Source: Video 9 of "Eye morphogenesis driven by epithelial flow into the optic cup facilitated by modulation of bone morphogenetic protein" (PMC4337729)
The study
The authors film living zebrafish embryos while the optic vesicle, an outgrowth of the brain, becomes the two-layered optic cup. They ask where the cells of the neural retina come from and test what BMP signalling does in this process.

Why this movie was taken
It is the experimental film of a pair; Video 8 is the control in the same view. The embryo carries rx2::BMP4, which drives BMP4 throughout the developing eye, and rx2::GFPcaax, a membrane-bound GFP (green) that outlines retinal stem and progenitor cells. Tissue without active rx2 is expected to be dark or faint. There is one panel, a lateral view of one eye, taken from 4D (3D over time) imaging of an anaesthetised embryo in agarose. Imaging starts at 20 hours post fertilisation, one frame per 10 min; 97 frames would span about 16 h. No clock or scale bar is visible in the frames supplied. The depth of the plane and the nasal-temporal direction are not stated for this file.

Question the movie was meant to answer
How does the shape and arrangement of the eye tissue change over time when BMP4 is expressed throughout the eye, compared with the control?

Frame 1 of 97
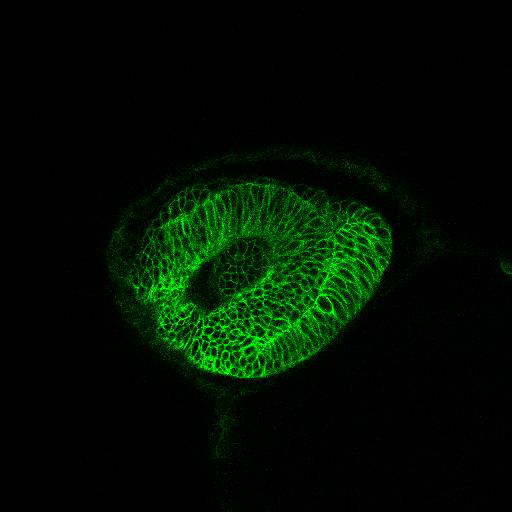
The neural retina is being built here from the optic vesicle, an outgrowth of the brain with two epithelial layers joined at the rim. In normal zebrafish eyes, the lens-facing layer bends around the lens, while much of the lens-averted layer flows around the rim to join it; the remainder flattens into pigment epithelium. Driving BMP4 throughout the rx2 domain tests whether cells can still leave the outer layer. In a lateral section, much of the rim lies in front of the plane; the turn is cut mainly at the ventral edge, where the optic fissure forms.

At about 20 hpf, folding has already begun: elongated, rx2::GFPcaax-outlined neuroepithelial cells surround a hollow holding faintly outlined cells, probably the forming lens. On one flank, a bright seam separates packed cell profiles nearer the lens from a thick outer row of columnar cells. This seam is probably where the apical faces of the two layers meet across the collapsed vesicle lumen; the large, rounded cell beside it fits a progenitor entering mitosis at its apical surface. On the opposite flank, the outer layer is only a low row of polygonal cells. In the control at this age, the corresponding outer row is lower and dimmer, so the tall row here may be an early difference, though the planes may not match.

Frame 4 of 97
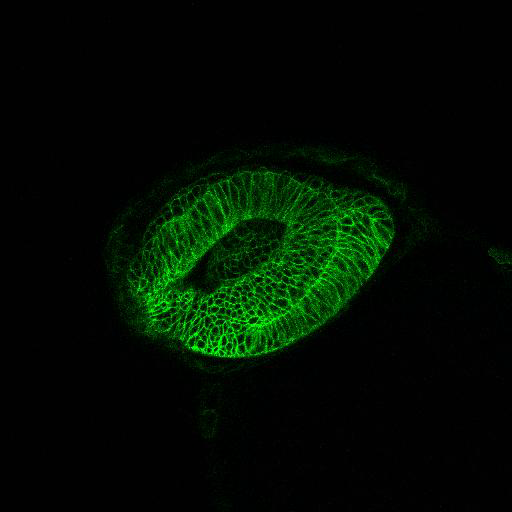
The two retinal layers keep their arrangement over these 30 minutes while the cup deepens or the optical plane shifts slightly. The hollow around the lens cells becomes longer, and the retinal basal surface facing it reads as a smoother edge. Lens-facing progenitors on the far flank remain tall and radially aligned, as expected of a bending pseudostratified epithelium. Because the whole eye also drifts, I would not read the wider hollow as growth or folding alone.

The large rounded progenitor at the apical seam persists for the first ten minutes, then is gone by twenty. That fits mitotic rounding followed by division, but no daughter pair is clear, so it may have left the plane. A similar rounded cell appears briefly among the lens cells, perhaps another mitosis.

The outer row beside the seam still consists of tall, rx2::GFPcaax-outlined columns, with no clear emptying around the rim. Thirty minutes is too short to call this a BMP4-induced arrest.

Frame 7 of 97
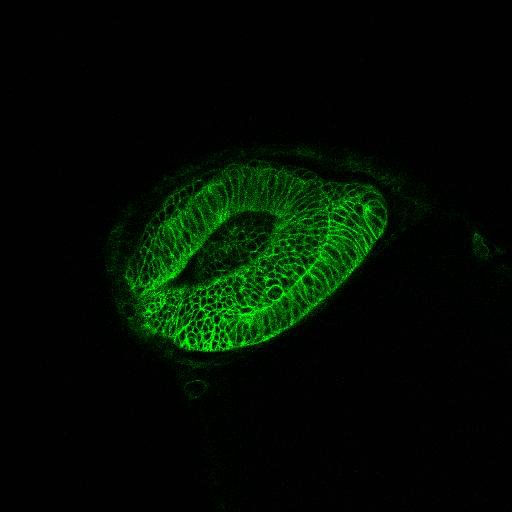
Another retinal progenitor has probably rounded up for division while the two-layered arrangement holds. On the lens-facing side of the seam, a small round profile at ten minutes swells into a large, clear circle and stays round through thirty, without visible cleavage. Neural progenitors normally bring their nuclei to the apical surface to divide, so a second rounded cell touching the seam strengthens its reading as apposed apical faces. BMP4 expression has therefore probably not stopped these cells from cycling.

At one end of the eye, a notch sharpens where the seam approaches the tissue surface, and outer-row cells fan around the adjoining bulge. This could be local bending or a slightly different optical section as the eye drifts; no cell can be followed crossing to the lens-facing side. The rest of the outer row remains tall and continuous, neither flattening nor clearly emptying, but after one hour that could still be normal timing rather than a BMP4 block.

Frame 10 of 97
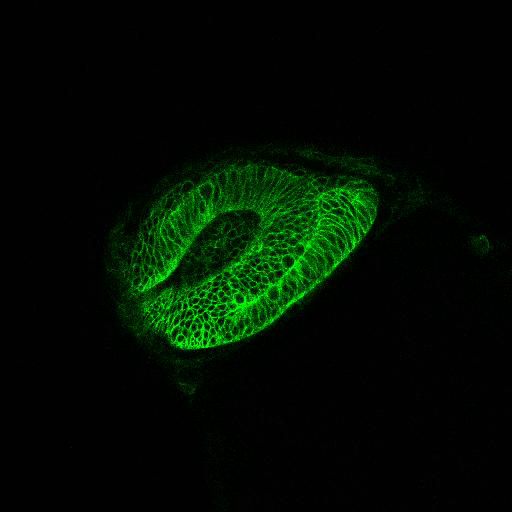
Progenitors in both retinal layers are probably still cycling, rounding up at the seam where their apical faces meet. The large rounded cell on the lens-facing side fades within twenty minutes without a visible daughter pair. Meanwhile an outer-row cell swells against the seam, stays round for about ten minutes, then is no longer distinct. Two more lens-facing cells round up beside the seam, one of them already smaller by the last frame. Rounding on both sides strengthens the reading of the seam as a shared apical surface. It also suggests that the BMP4-exposed outer layer still behaves like proliferative neuroepithelium, although no cleavage is seen and cells may leave the plane.

The outer row remains tall, rx2-active and continuous, with no traceable passage around the rim. The notch I described earlier has softened, so it was probably partly a matter of optical section. At about 21.5 hpf, persistence of this row is consistent with blocked flow but does not yet show it.

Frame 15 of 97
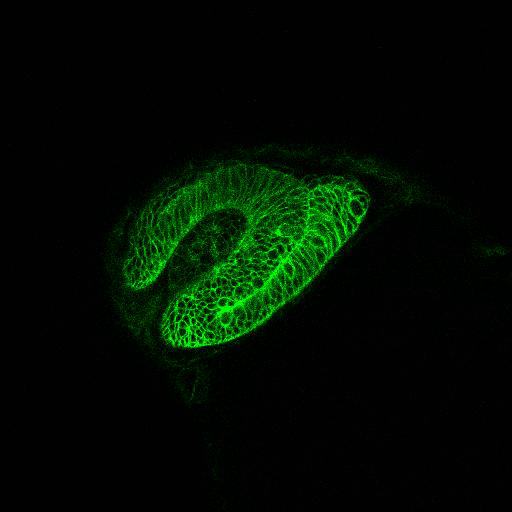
The ventral side of the eye opens during these 50 minutes, up to about 22.3 hpf, as two retinal margins come apart below the lens. The fuzzy rx2-active profiles that bridged them disappear, and the margin of the two-layered flank becomes blunt and smoothly bounded. This gap is probably the optic fissure, since the control in the same view has a slit between two margins in the corresponding place. A forming fissure would produce this opening, but drift to a different depth could contribute. No cell can be followed around the margin.

The BMP4-exposed outer layer remains a tall epithelium. The corresponding control row is already low and faint by 21.5 hpf, which makes retention here more likely to be abnormal.

Progenitors keep rounding up at the seam on both sides, most within one or two frames, as expected for brief apical mitoses. On the far flank, a swollen cell shrinks to a small circle at the surface facing away from the lens, then vanishes, which places its apical side outward, matching the seam. At the outer row's far end, a large round profile enclosing a second ring appears in the last frame; it could be a dividing or dying cell.

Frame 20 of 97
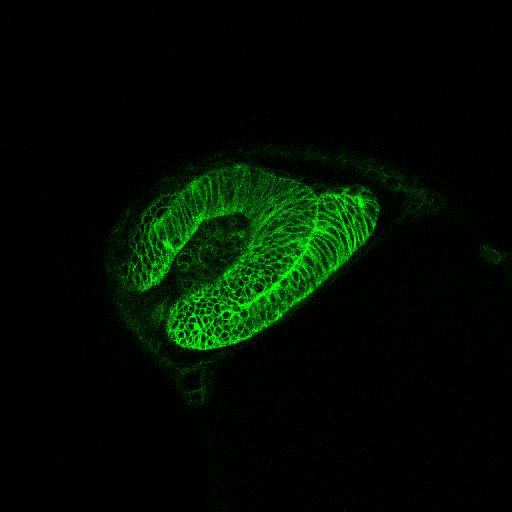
The BMP4-exposed outer layer remains a tall, rx2-active epithelium into about 23.2 hpf. At its far end, rounder and mixed profiles give way to long, curved columns running from the seam to the outer surface. Cells lengthening or realigning could produce this, as could a tilt in the optical plane. Either way, the row has not thinned toward flat pigment epithelium, and no cell can be followed around the rim.

The seam now ends farther from the lip beside the lens, and small polygonal cells fill the space between; drift in depth could also do this. On the opposite flank, larger polygonal profiles become clearer outside the columnar retina, possibly outer-layer cells cut obliquely.

Progenitors still round up on both sides of the seam for ten to twenty minutes. The large cell at the row's far end loses its inner ring, rounds fully, then disappears; a bright speck appears nearby afterward. Division remains plausible, but death is not excluded. Continued proliferation would help keep the outer layer populated.

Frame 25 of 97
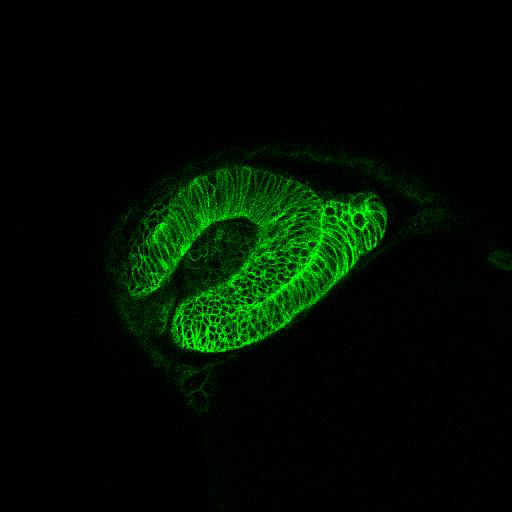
A progenitor in the retained outer layer probably divides at about 24 hpf. An oval cell against the outer side of the seam swells into a large circle, and ten minutes later two smaller, touching circles occupy its place, lying along the seam; two oval profiles still mark the spot in the last frame. Both daughters therefore probably stay in the epithelium, with their apical faces on the seam. This supports apical mitosis more strongly than the earlier lone circles. It also suggests neural-retina-like behaviour, because prospective pigment epithelium in normal zebrafish largely stops proliferating during this period (PMC8530511).

At the outer row's far end, another large cell becomes oval, then round, with smaller round profiles nearby, and the basal outline indents beside this lobe. Local folding or a shift in plane could explain the indentation.

The row remains tall, rx2-active and continuous, whereas the corresponding control row at 24 hpf is faint and about a third as thick, so retention is now clearly abnormal in this plane. The retinal surface around the lens cells is a smoother, rounder arc, so inner-layer bending may be continuing without emptying of the outer layer.

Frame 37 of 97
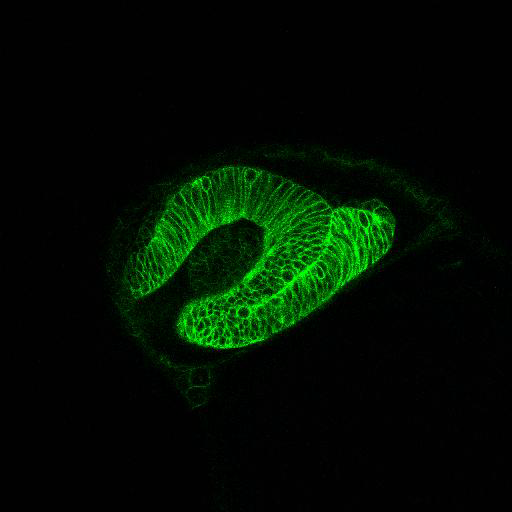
The BMP4-exposed outer layer has still not emptied by about 26 hpf and is adding cells by division. At its far end, the large round cell splits within ten minutes into two equal, touching circles, a clear sign of division. Near the seam, a rounded lens-facing cell is likewise replaced by two smaller profiles at about 24.5 hpf, and ten minutes later two touching outer-row cells may be sisters. Later, rounded cells sit at the outward, apical surface of the curved retina. Proliferation in both layers thus helps keep the outer row populated.

The row stays tall, continuous and rx2-active, while the control's outer row has become a thin, faint rim. The rx2 element is normally restricted to neural-retina progenitors as development proceeds (PMC7215994), so the signal suggests these cells keep that identity. Long, aligned columns replace the rounded profiles at the far end. Here a notch between the lobe and the back of the lens-facing retina has deepened since 24 hpf, so the retained tissue bulges as a separate lump.

On the opposite flank, the polygonal profiles outside the columns thin out to a few faint outlines, so those outer cells may have flattened, lowered rx2 activity or left the plane.

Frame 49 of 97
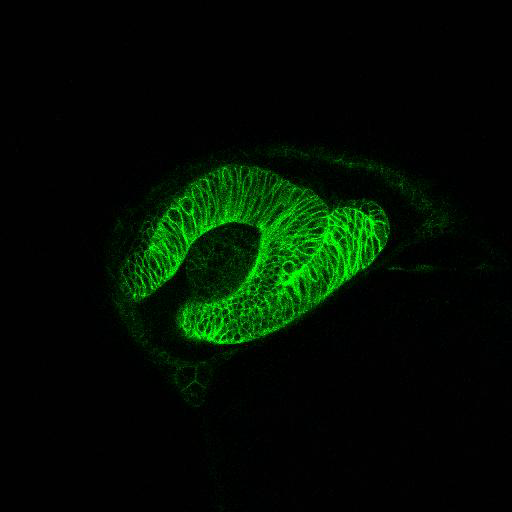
The BMP4-exposed outer layer is still in place at about 28 hpf, although the control's outer layer is no longer visible on the matching flank. Its far lobe remains a thick, rx2-active array of long columns behind a persistent notch, which further favours stalled flow.

The part near the fissure is less clear-cut. The apical seam holds its length until about 26 hpf and then loses over a third of it by the end, with small polygonal profiles between its end and the fissure margin. Some outer cells may be turning around that margin into the lens-facing layer, or the tilted layers may be drifting through the plane; no cell can be followed. The two fissure margins stay apart.

The inner layer keeps shaping the cup, its basal surface forming a rounder arc around the lens cells. It also still proliferates: a rounded cell on its outward apical surface is followed within 30 minutes by two large, touching circles, which could be daughters or neighbours rounding together. Faint outlines persist outside the opposite flank, perhaps outer cells that are flatter and weakly rx2-active.

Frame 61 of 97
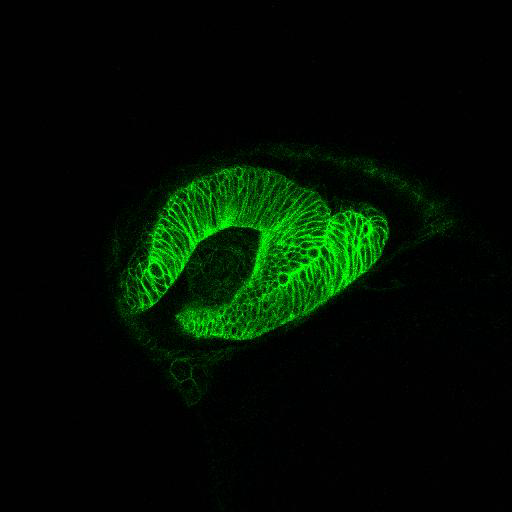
The BMP4-exposed outer layer is still a tall epithelium at about 30 hpf, so retention now looks lasting rather than delayed. Its columns stand in a regular, parallel row between the apical seam and the outer surface. The seam's end has barely moved in two hours, so any transfer of outer cells around the fissure margin is not progressing visibly here.

The ventral gap remains open. The margin of the two-layered flank tapers and the opposite margin edges toward it, slightly narrowing the gap without contact, though tilt could do this. The control shows only a narrow slit at this age. The inner layer's basal surface also develops a sharp corner where it turns toward the two-layered flank, instead of a smooth arc around the lens. Faint curved outlines in the hollow look more concentric, as in a lens beginning to organise its fibres.

Progenitors still round up at apical surfaces in both layers, including the far lobe, so proliferation probably helps maintain the retained tissue. Several also round up near the opposite fissure margin.

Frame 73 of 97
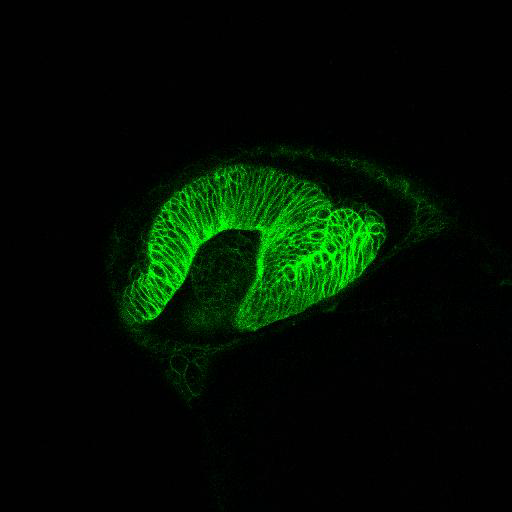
The BMP4-exposed outer layer is still a tall neuroepithelium at about 32 hpf, with its columns meeting the lens-facing layer at a bright apical seam whose end has barely shifted. This is further evidence of lasting retention.

The main change is at the fissure: the visible gap more than doubles between 31 and 32 hpf. The tapered end of the two-layered flank blurs into haze from about 30.7 hpf and has almost gone by the end, leaving a sharper, blunt margin farther back. Focus loss as this end moves out of the plane explains the haze better than death; true withdrawal is possible too. The small polygonal cells behind it give way to long, parallel columns, probably because the plane now runs along them.

Near the opposite fissure margin, three or four cells round up together at about 30.5 hpf, so that edge is proliferating strongly. Others round up on both sides of the seam and along the inner layer's outward apical surface, including an adjacent pair near 31 hpf. A bright clump inside the inner layer, present for about 40 minutes, may be a dying cell.

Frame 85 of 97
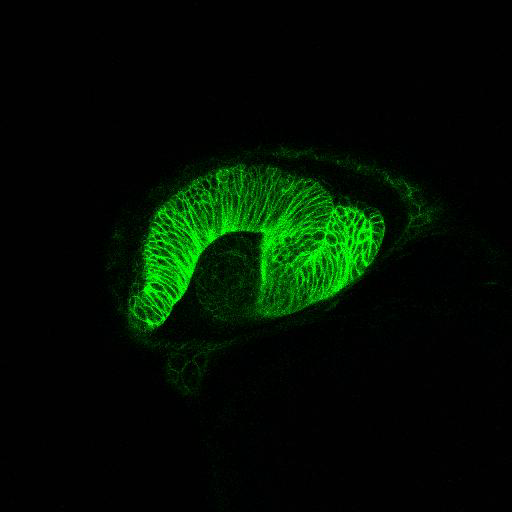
The BMP4-exposed outer layer still includes a tall, rx2-active neuroepithelium at about 34 hpf, so retention now spans nearly the whole movie. At the lobe's far tip, however, the outermost cells change: curved, elongated profiles give way to a single row of short, dimmer cells, separated from the lobe's columns by a bright line. Some outer cells may be flattening toward a pigment-epithelium-like shape there, although a plane shift could contribute. The bright line is probably an apical interface between this row and the lobe.

The apical seam becomes less distinct at its fissure end, where small polygonal profiles appear on the lens-facing side. Columns cut more obliquely would explain this better than mixing of the layers. The fissure gap keeps widening slowly as the margin beside this row fades and ends farther back. The lens is therefore largely uncovered on this side.

Near the opposite margin, cells swell and round up in the last frame, probably entering division rather than bending the edge. Progenitors also round up along the inner layer's outward apical surface over the back of the cup. The lens outlines form a clearer, concentric ball, strengthening the idea that its fibres are organising despite the misplaced retinal tissue.

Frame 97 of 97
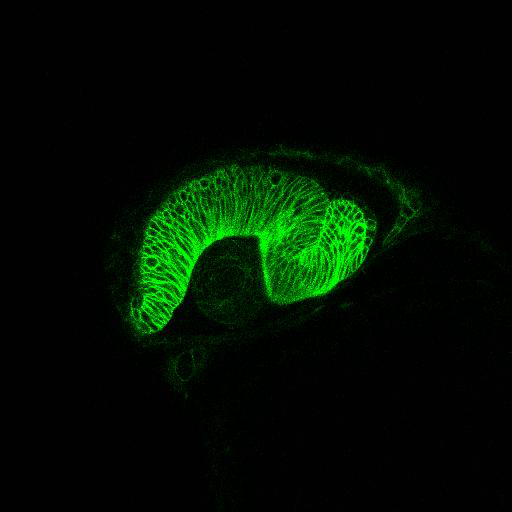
The BMP4-exposed eye ends at about 36 hpf with a lobe of tall, rx2-active neuroepithelium still folded against the lens-facing retina and a wide ventral gap. The control at this age has a single columnar layer on the matching flank and only a narrow slit, so both defects fit arrested flow under BMP4. In other work, rx2-driven BMP4 arrests flow especially on the temporal side (PMC6395882), and early BMP induction produces coloboma by disturbing morphogenesis (PMC7215994). No cell can be followed around the margin here.

The fissure margin beside the lobe regains a sharp, blunt outline, and long columns fan around the end of the seam, as at a hairpin where the two layers are continuous. At the opposite margin, one or two swollen cells round up within ten minutes and lose that shape by twenty, a likely mitosis.

In the far lobe, rounded cells repeatedly touch the bright line near its outer edge, and the single row of short, dimmer cells beyond it persists. Rounding there fits an apical surface. The lobe is probably a fold of retained retina, apposed to lens-facing retina on one side and to flatter outer cells on the other.

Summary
The neural retina is a proliferating neuroepithelium that bends around the lens. In normal zebrafish, much of the lens-averted layer joins it by flowing around the rim. In this BMP4-expressing eye, one flank begins at about 20 hpf with two tall, rx2-active layers meeting at a bright, probably apical seam. That arrangement persists through 24 and 30 hpf. At 36 hpf, a thick lobe of columnar cells still lies folded against the lens-facing retina.

Outer-layer cells divide at the seam and in the lobe at about 24 hpf, so the retained tissue behaves like neural retina rather than pigment epithelium. The inner layer meanwhile forms a deep arc around a lens that becomes a concentric ball.

From about 22 hpf the retina is open ventrally between two margins, probably those of the optic fissure. The gap never closes and widens abruptly after 31 hpf, as the end of the two-layered flank leaves the plane or withdraws. The seam loses over a third of its length, mainly between 26 and 28 hpf. Near the fissure, some outer cells may thus have joined the retina, or the plane may have shifted. I followed no cell around the rim, most of which lies outside this section.

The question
The eye still forms a cup, but an unequal and ventrally open one. The opposite flank becomes mostly a single columnar layer, while the two-layered flank keeps a thick, rx2-active lobe facing away from the lens. Frames 1, 10 and 25 show the two layers and seam; frame 61 shows them at about 30 hpf; frame 97 shows the remaining lobe, shorter seam and wide gap.

In the control, the matching outer row is already lower and dimmer at 20 hpf, about a third as thick as here at 24 hpf, and gone from view by about 28–30 hpf. Its fissure margins stay close together, leaving only a narrow slit. The contrast fits arrested or incomplete flow under BMP4, with a fissure defect as its likely consequence. Other work reports that rx2-driven BMP4 arrests flow especially on the temporal side (PMC6395882), so the two-layered flank is probably temporal. One embryo per condition, untracked cells and a changing plane still limit the conclusion.

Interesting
1. The flanks differ. Low polygonal cells outside the opposite flank (frames 1–25) are largely gone by frame 97, so that side may have emptied or flattened despite BMP4. Confident of the difference, unsure of its cause. Test: track photoconverted outer cells on both flanks in 3D, and map BMP antagonists and phospho-Smad1/5.

2. The lobe probably has an apical surface on its far side too. Rounded cells touch a bright line near its outer edge, and the cells beyond shorten into a single, dimmer row (frames 73–97). The retained tissue may be an ectopic retina facing pigment-epithelium-like cells. Moderate confidence. Test: stain ZO-1, aPKC, laminin, Vsx2 and pigment-epithelium markers.

3. The inner layer's lens-facing surface develops a sharp corner where it turns toward the two-layered flank (frames 61 and 97), absent from the same flank of the control. Retained tissue behind it could buckle the epithelium, or the open fissure could remove a constraint. Low confidence. Test: reconstruct the volumes with a fissure marker, then cut the tissue by laser and measure recoil.

